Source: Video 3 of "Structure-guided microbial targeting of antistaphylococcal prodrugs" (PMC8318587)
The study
The authors look for the bacterial esterases that activate carboxy ester prodrugs in Staphylococcus aureus, and test which ester groups are cut by these enzymes, by live bacteria and by human and mouse sera.

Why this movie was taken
It is one of four movies (Videos 1-4), each with a different pro-fluorescent ester substrate given to live S. aureus; this one uses substrate 5O. The substrates become fluorescent (fluorescein, green) when an esterase cuts the ester. The bacteria (strain not stated for this experiment) sit in a microfluidic chamber at 37°C under a 100x objective. Buffer (PBS) flows first; at 10 min it is switched, over about 2 min, to PBS with 1% DMSO and 10 µM substrate. Only the green fluorescence channel is shown, at constant exposure and gain. Cells also have a weak intrinsic fluorescence, used to find them before substrate is added. Images were taken every 2 min; the printed clock runs from 0 to 36 min in the usable frames, and "+ 5O" marks substrate present. Single panel; scale bar 5 µm.

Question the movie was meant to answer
Does the green fluorescence of the bacteria change after substrate 5O is added, and if so how fast, by how much and how evenly across cells?

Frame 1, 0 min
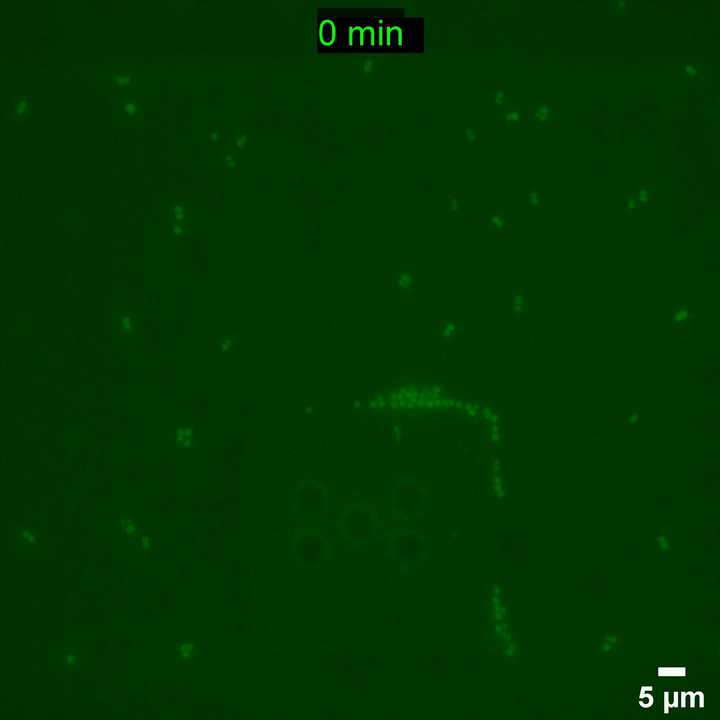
These are live *Staphylococcus aureus* cells, non-motile cocci about 1 µm across, held in a flow chamber in PBS at 37°C. The species divides in successive, differently oriented planes and its daughters stay attached for a while, which fits the pairs and small groups of three or four scattered across the chamber. The longer row and the packed patch follow the edge of a chamber structure, so those cells were probably caught there by flow or loading rather than arranged by division.

The experiment probes the cells' esterases. The related work from this study points to the hydrolases GloB and FrmB as activators of carboxy ester prodrugs. Substrate 5O should be dark until its ester is cut. To light up a cell, it must cross the thick peptidoglycan wall and the membrane, meet a competent esterase, and yield fluorescein faster than the product leaks out or is pumped away. The signal will therefore report uptake, cleavage and retention together.

No substrate is present yet. The cells glow only weakly, barely above the medium, with intrinsic fluorescence that probably comes largely from oxidised flavins. Brightness differs modestly between cells, partly through focus and overlap in clusters. This is the baseline. Without nutrients in PBS, little growth is expected, so later brightening should not simply reflect more cells.

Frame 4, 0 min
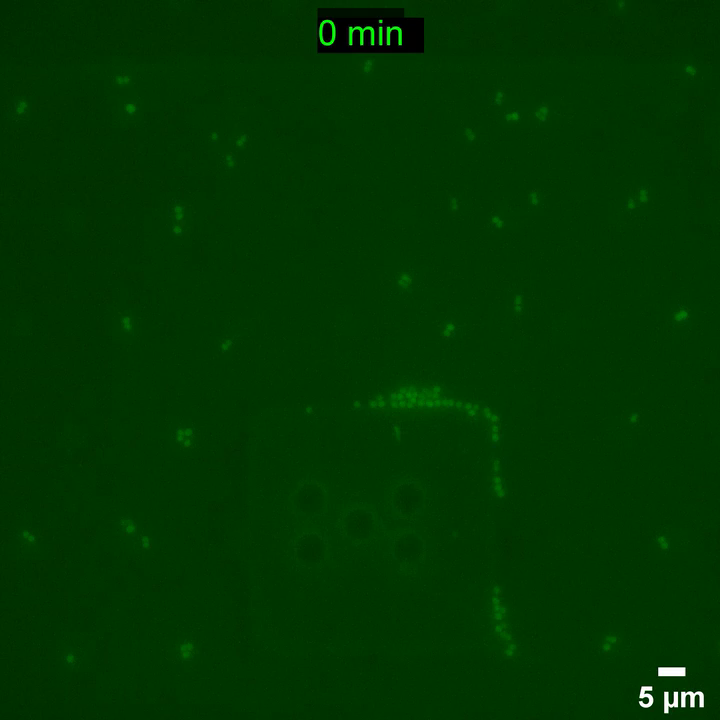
The bacteria show no change, and the printed clock still reads 0 min, so this is most likely the same time point held on screen. Every pair, tetrad and edge-trapped row keeps its position, cell number and weak intrinsic glow, and the faint differences in the medium are no larger than image noise.

Because no experimental time has passed, this sameness cannot yet show that the cells' autofluorescence is stable, that they resist bleaching, or that they have stopped dividing in PBS. Those controls depend on the substrate-free images up to the switch at 10 min. For now the cells have met no 5O, so their esterases have no fluorogenic ester to cut, and the dim signal remains the starting level against which any fluorescein must be judged.

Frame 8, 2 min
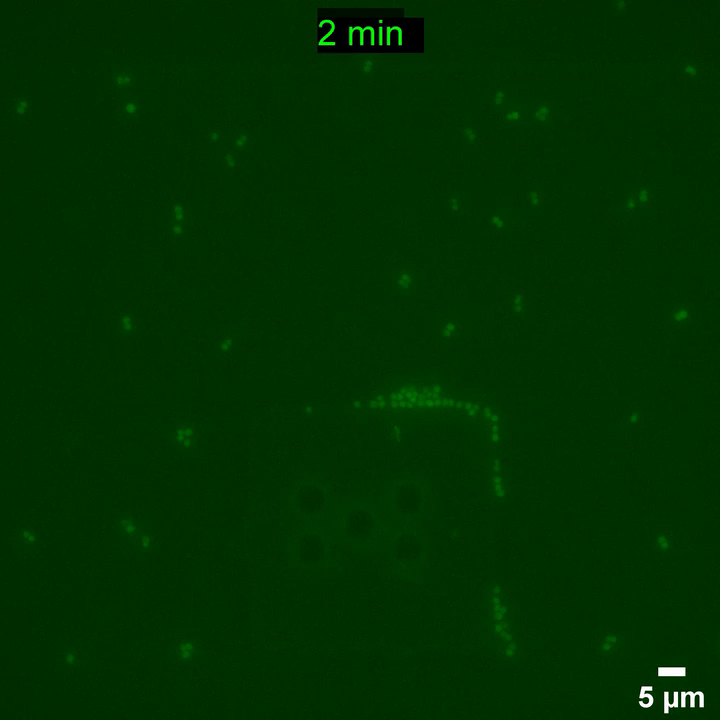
The bacteria stay at their baseline through the first real 2 min of buffer flow. The same pairs, tetrads and edge-trapped cocci keep their places and cell numbers, with no cell visibly dividing, detaching or lysing. One interval is too short to prove growth arrest, since even in rich medium *S. aureus* needs roughly 20-30 min to double, but it does show that the cells are held firmly against the flow.

Their intrinsic glow above the fluid is essentially unchanged. The medium and the square chamber structure both darken by about a tenth, including around the round spots inside it where there are no cells, so this is not a change in bacterial metabolism. The cells stay equally sharp, so focus is not the cause; bleaching of background fluorescence, or loss of fluorescent fluid, could explain it. Without 5O, the esterases have no fluorogenic ester to cut, and the cells do not brighten by themselves. This is the first, still brief, evidence that the no-substrate baseline is steady.

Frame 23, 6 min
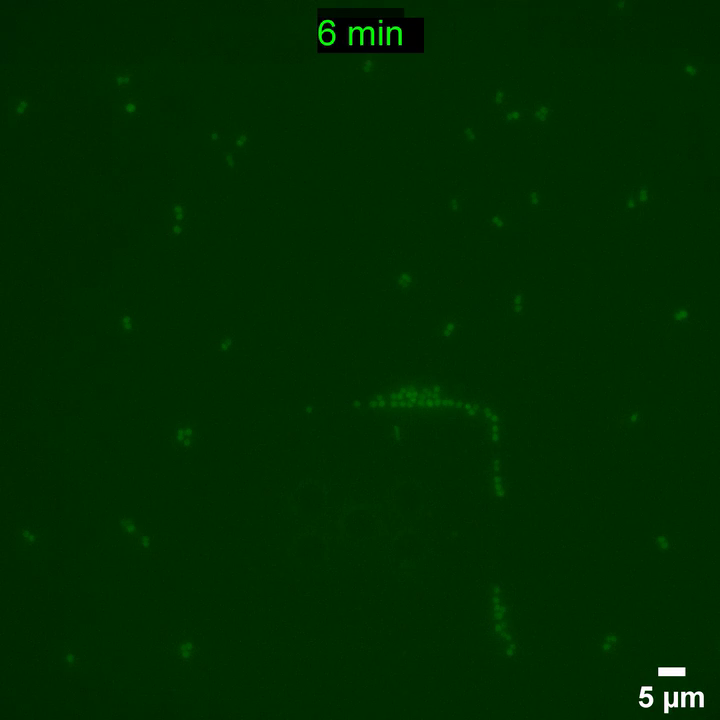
The bacteria remain close to their intrinsic baseline through 6 min of buffer. The same pairs, tetrads and trapped cocci hold their places, with no visible division, lysis or detachment, and none brightens. Their average glow above the fluid has slipped by about a tenth since 0 min. Mild bleaching of their flavins is the likeliest reason, although a shift toward reduced, non-fluorescent flavins would look the same.

The surroundings dim as well. The round spots inside the square structure were dark against a faintly glowing surround, and that contrast fades by 4 min and is almost gone at 6 min. The structure loses glow at least as fast as the open fluid. PBS washing out weakly fluorescent fluid may contribute, but washout should act mainly on the fluid, so bleaching of the structure's own fluorescence is probably part of it; the movie cannot say how much. Focus is not the cause, since the cells stay equally sharp. The cells now sit in a darker surround, which will make any fluorescein they produce from 5O easier to detect.

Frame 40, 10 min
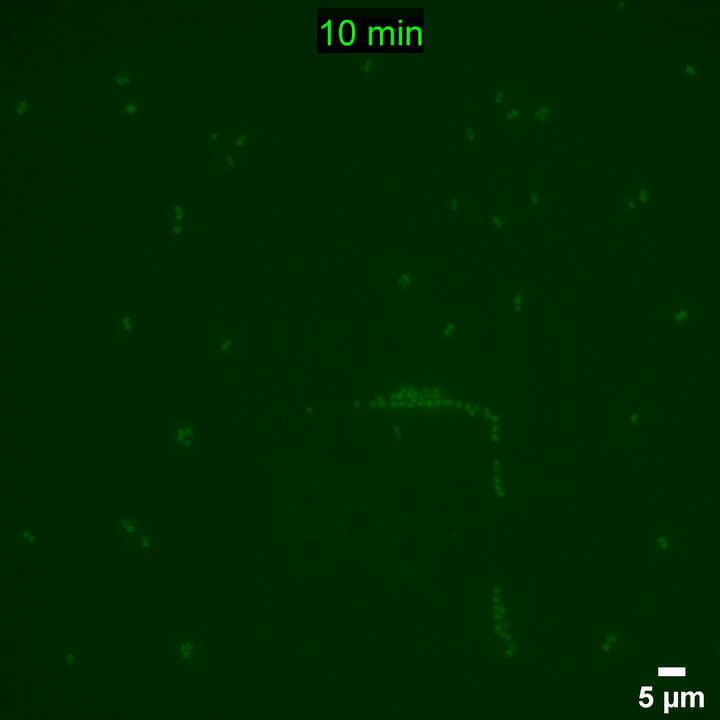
The bacteria finish the buffer phase at or a little below their starting intrinsic glow, with no pair, tetrad or edge-trapped coccus brightening by 10 min. The "+ 5O" mark is not yet shown, so this is effectively the last substrate-free image. The cells keep their places and numbers, and the modest brightness differences between them persist. Those differences therefore predate any ester cleavage and should be allowed for when judging how evenly the cells respond.

Above the fluid, the average cell has lost about a fifth of its glow since 0 min, probably through bleaching of flavins. This drift works against a later rise, and it makes 10 min rather than 0 min the fair starting level. The surroundings are now nearly uniformly dark and their fading has slowed, with the round spots in the square structure barely detectable.

This baseline rules out spontaneous brightening over 10 min in PBS, but it does not control for the 1% DMSO that arrives with 5O. Because the exchange takes about 2 min, the cells' true exposure will begin gradually between 10 and 12 min.

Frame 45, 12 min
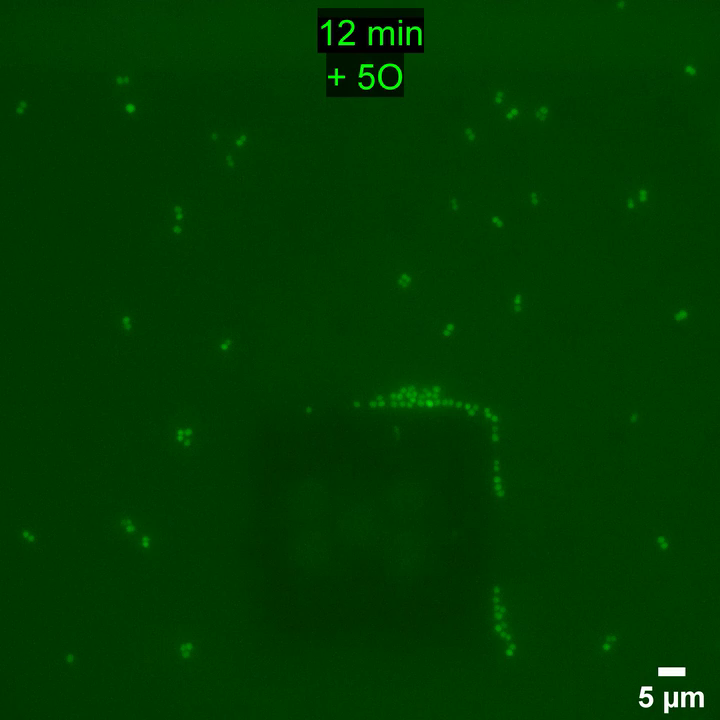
The cocci have just met 5O and already glow well above their baseline, the first sign that their esterases may be cutting the ester and retaining fluorescein. Their average brightness above the fluid has roughly doubled since 10 min. Almost every coccus takes part, and the relative spread between cells has grown only slightly: the tetrads and one coccus in the packed patch stand out, while a lone coccus across the block from the tetrad and one in the row down the block's side stay at baseline. Cell outlines are only marginally sharper, too little for a focus shift to explain a doubling.

The surrounding fluid brightens too, broadly rather than as halos around cells, so most of its signal probably arrives with the flow, as free fluorescein or weak substrate fluorescence. In the study's companion recordings the fluid brightens strongly with 1O but not with 3C or 9C, so this depends on the substrate. With 9C the cells do not brighten either, which argues against the switch itself, or the DMSO presumably in it, as the cause here. Only the cells' excess over the fluid counts as their response, and some free dye could enter them without being cut inside.

The square structure stays darker than the fluid while its round spots match the fluid's brightness, so it is probably a solid or shallow block with fluid-filled recesses.

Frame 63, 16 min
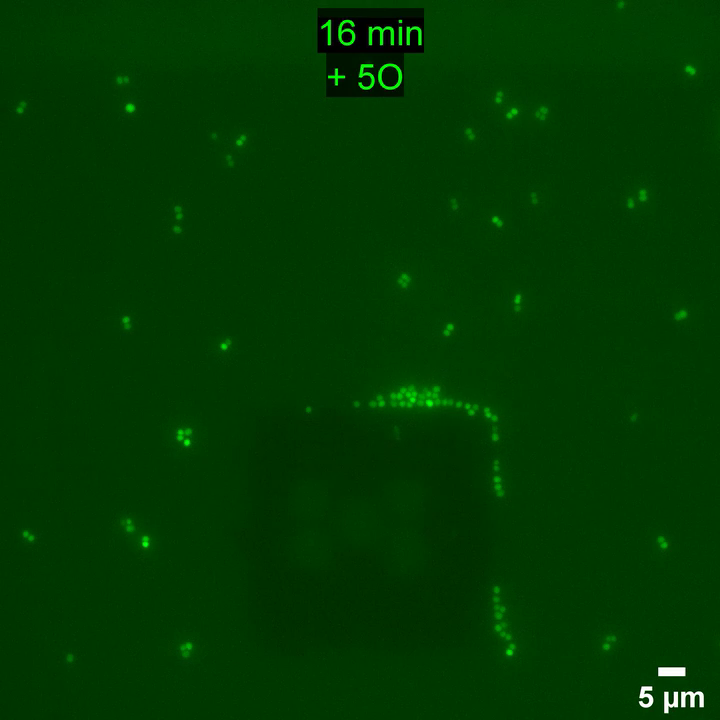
The cocci are now accumulating fluorescein from 5O. Their average excess over the fluid grows from about twice to nearly three times its 10 min level between 12 and 16 min, with a clear step by 14 min and a smaller gain afterwards. The fluid dims slightly over the same period, so overlying light cannot explain the rise. Intracellular cleavage with product retention is the simplest reading; in the companion 9C recording, presumably with the same DMSO, the cells do not brighten.

The response has become strikingly uneven. In the tetrad beside the block, one coccus goes from among the dimmest to the brightest, and several pairs hold one bright and one dimmer sister. Neighbours share nearly the same substrate supply and focus, so the cells themselves probably differ in envelope permeability, esterase activity, fluorescein export or internal pH, which alters fluorescein's brightness. A few cells, such as the lone coccus across the block, do not respond.

The fluid keeps most of the brightness it gained at 12 min. That fits a constant supply of free fluorescein or weakly fluorescent substrate in the inflow rather than a passing pulse.

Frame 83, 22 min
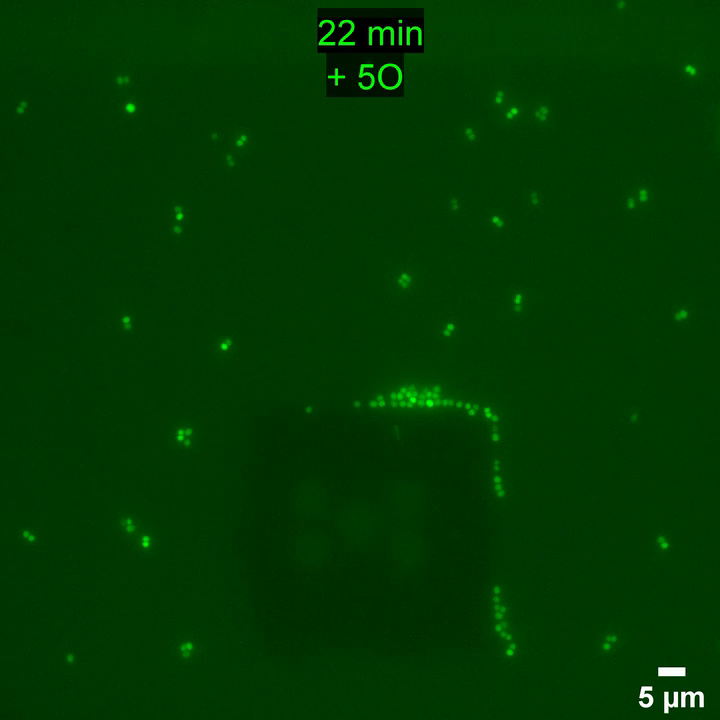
The population has nearly reached a plateau. Most cocci gain only slightly between 16 and 22 min, under a tenth on average, although 5O is still being supplied, so fluorescein production is probably close to balanced by its leakage or export. Slowed cleavage or bleaching could also flatten the curve.

Beneath that plateau, single cells change independently. In the tetrad beside the block, the coccus that had become brightest loses about half of its gain by 18 min and most of it by 20 min, falling to the level of its dimmest sister or below, and stays dim. In the small vertical trio above it, the middle coccus brightens steadily from 16 to 22 min and more than doubles. Sisters sharing fluid, light and focus do not follow, so bleaching or supply cannot explain these changes. The dimmed cell stays in place, which argues against complete lysis; it probably expelled or leaked dye, or acidified, which dims fluorescein.

This qualifies my 16 min reading: some cell-to-cell differences are transient states rather than fixed esterase levels, although the brightest cells in the packed patch do persist.

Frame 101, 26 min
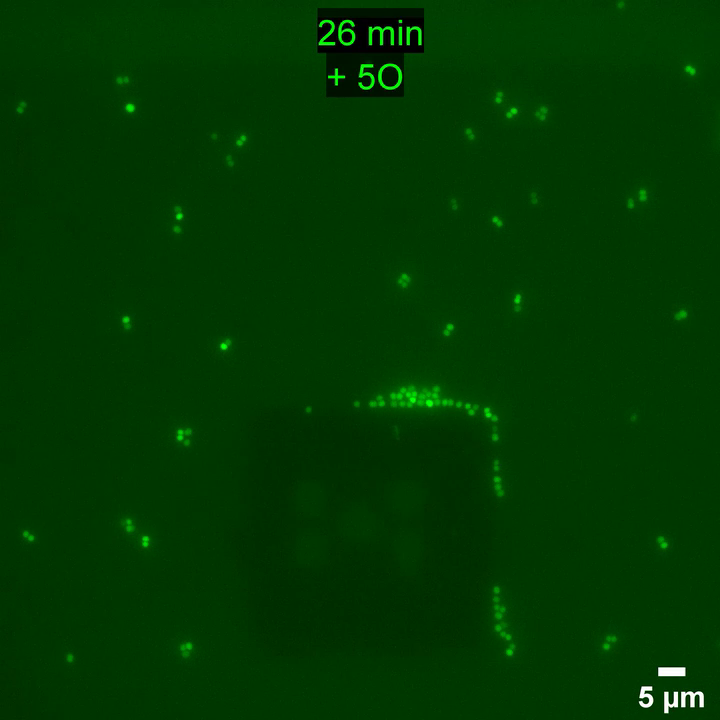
The cocci hold their plateau from 22 to 26 min, with 5O still flowing and only a few per cent gain in the population's average signal. Most cells have now stayed near the same brightness for about 10 min, which fits cleavage balanced by dye loss, though a constant signal cannot distinguish rapid turnover from nearly stopped cleavage with good retention.

One clear loss stands out. On the tetrad's side of the block, in the lower of two neighbouring small groups, one sister of a pair that had been among the brightest cocci fades through 24 min to about the level of its partner, which does not fade. Its loss is slower than that of the tetrad coccus, and gradual leakage, export or acidification could each produce it; bleaching alone should have dimmed the partner too. Elsewhere the differences persist: the brightest cocci in the packed patch and the middle coccus of the vertical trio remain bright, and the dimmed coccus in the tetrad does not recover. Differences in uptake, esterase activity, export or internal pH therefore often last for minutes or longer.

No cell visibly divides or detaches. After 26 min, roughly one doubling time in rich medium, this strengthens the case that growth is slow or arrested in PBS.

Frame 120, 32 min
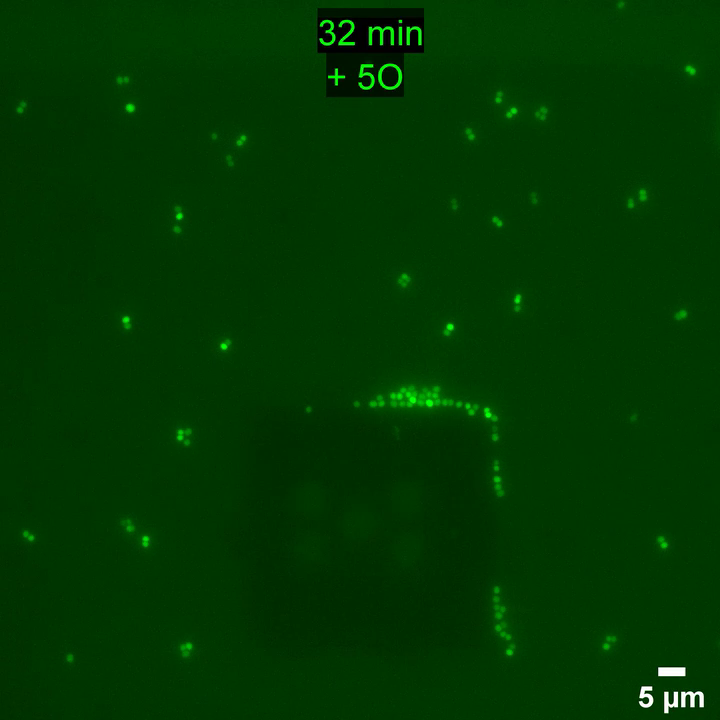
The population stays on its fluorescein plateau to 32 min, but individual cocci still leave it. At the corner of the block, one coccus of the edge-trapped row brightens by 28 min to become one of the brightest in the field, and the one touching it rises less. In the pair just above the packed patch, one sister brightens between 28 and 30 min and stays bright at 32 min, while its partner barely changes. In the pair below the vertical trio both sisters brighten at 30 min. On the tetrad's side of the block, in the upper of two neighbouring small groups, a coccus loses about half its signal between 28 and 32 min without leaving its place.

The steady average therefore hides cells moving in both directions. The late brightening suggests that these cocci still take up and cleave 5O, and that export slowed or uptake rose; a rise in internal pH would brighten existing dye without new cleavage. The dimming probably reflects dye loss or acidification, as in the earlier tetrad cell.

Because some sisters change alone and others together, these shifts point to single-cell state that attached cells sometimes share. Most other differences persist, and no cell visibly divides or detaches.

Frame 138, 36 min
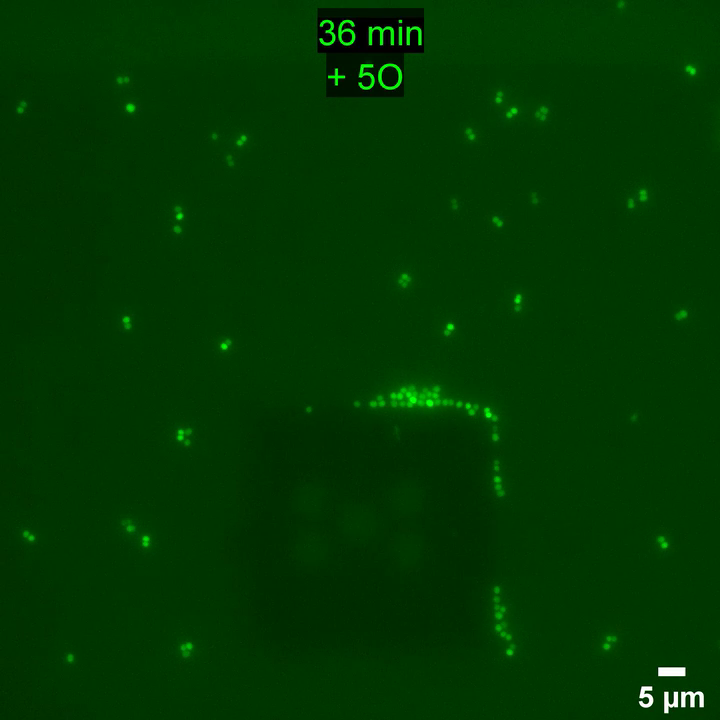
The cocci end the recording on the same fluorescein plateau, with the average unchanged from 32 to 36 min. In the pair below the vertical trio, the brighter coccus loses roughly a fifth of its signal over these 4 min, back to about its 26 min level, so its late brightening was temporary. In the trio, the upper and lower cocci stay dim and nearly constant beside their bright middle sister, whose own level wavers. The bright coccus above the packed patch and the one at the block's corner largely keep what they gained. Such differences between touching cells point to uptake, export or internal pH rather than to the supply of 5O.

Overall, 5O gives a quick response, starting by 12 min and about four-fifths complete by 16 min, then about 20 min of slow further gain and near-steady average. The cells end about three times as far above the fluid as just before 5O, very unevenly, even between attached sisters. This fits rapid ester cleavage in live *S. aureus*, with dye loss or slowed cleavage limiting accumulation. The movie cannot say which esterase acts, or separate its activity from permeability and retention.

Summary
Live *S. aureus* cocci convert the dark ester 5O into fluorescein if it crosses the wall and membrane and meets a competent esterase. Their brightness reports the balance of uptake, cleavage and dye retention, and also internal pH. From 0 to 10 min in PBS, the cells keep only their weak intrinsic glow, which fades by about a fifth, with no spontaneous brightening. At 12 min, as 5O arrives, nearly all brighten, roughly doubling their excess over the fluid, and by 16 min it is nearly three times the 10 min level. The average then creeps up only slightly until 36 min, so production is probably balanced by leakage or export, or cleavage has slowed.

Single cells still change: one tetrad coccus dims sharply by 18-20 min, another in a nearby pair fades at 22-24 min, and others brighten at 28-30 min. No division or detachment is visible, as expected without nutrients. The fluid steps up at 12 min and stays brighter than before 5O, so free fluorescein or substrate fluorescence persists in it.

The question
Yes, the bacteria brighten after 5O is added. The rise begins within about 2 min of the switch. Of the final average gain, about 43% is present at 12 min, 68% at 14 min and 79% at 16 min, before a near-plateau. The average excess over the fluid ends about three times its 10 min level. The response is very uneven: only two of 116 measured cocci stay at baseline, most gain roughly two- to fourfold, a few more than fivefold, and attached sisters often differ. Compare 10 min with 12, 16 and 36 min.

The movie answers timing and evenness fairly clearly. Amounts are on the displayed scale, and the few brightest cocci reach its ceiling, so theirs are underestimates. In the companion recordings, 9C gives no rise, which argues against DMSO or the switch as the cause; 1O lights cells and fluid almost at once, and 3C brightens cells more slowly but for longer. Without esterase-deficient cells, and with some free dye possibly entering from the fluid, the movie supports cleavage by the bacteria but does not prove it or identify the enzyme.

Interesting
Attached sisters often differ, as in the vertical trio and several pairs at 26 and 36 min. Before 5O the cells were much more alike, so the spread comes with the response. Uptake, esterase level, export or pH may diverge after division. I am confident of the difference, not its cause. Esterase reporter fusions, a pH sensor and efflux inhibitors could separate these.

Individual cocci gain or lose dye signal within one to three images, usually while their neighbours do not. Dimming could mean leakage, export or acidification, and brightening the reverse. I am confident of the clearest cases, such as the tetrad coccus and the coccus above the packed patch; smaller wavering is near the measurement's limit. Faster imaging with membrane-potential and pH dyes would test this.

Two cocci never respond: a lone one across the block from the tetrad, and one in the row down the block's side, between neighbours that do respond. They keep a steady intrinsic glow from 10 to 36 min. They may be damaged cells that cannot hold fluorescein, or cells that do not take up or cut 5O. Confidence in the non-response is fairly high, in its cause low. Propidium iodide, followed by regrowth in medium, would show whether they are alive, and whether living non-responders might escape an ester prodrug.

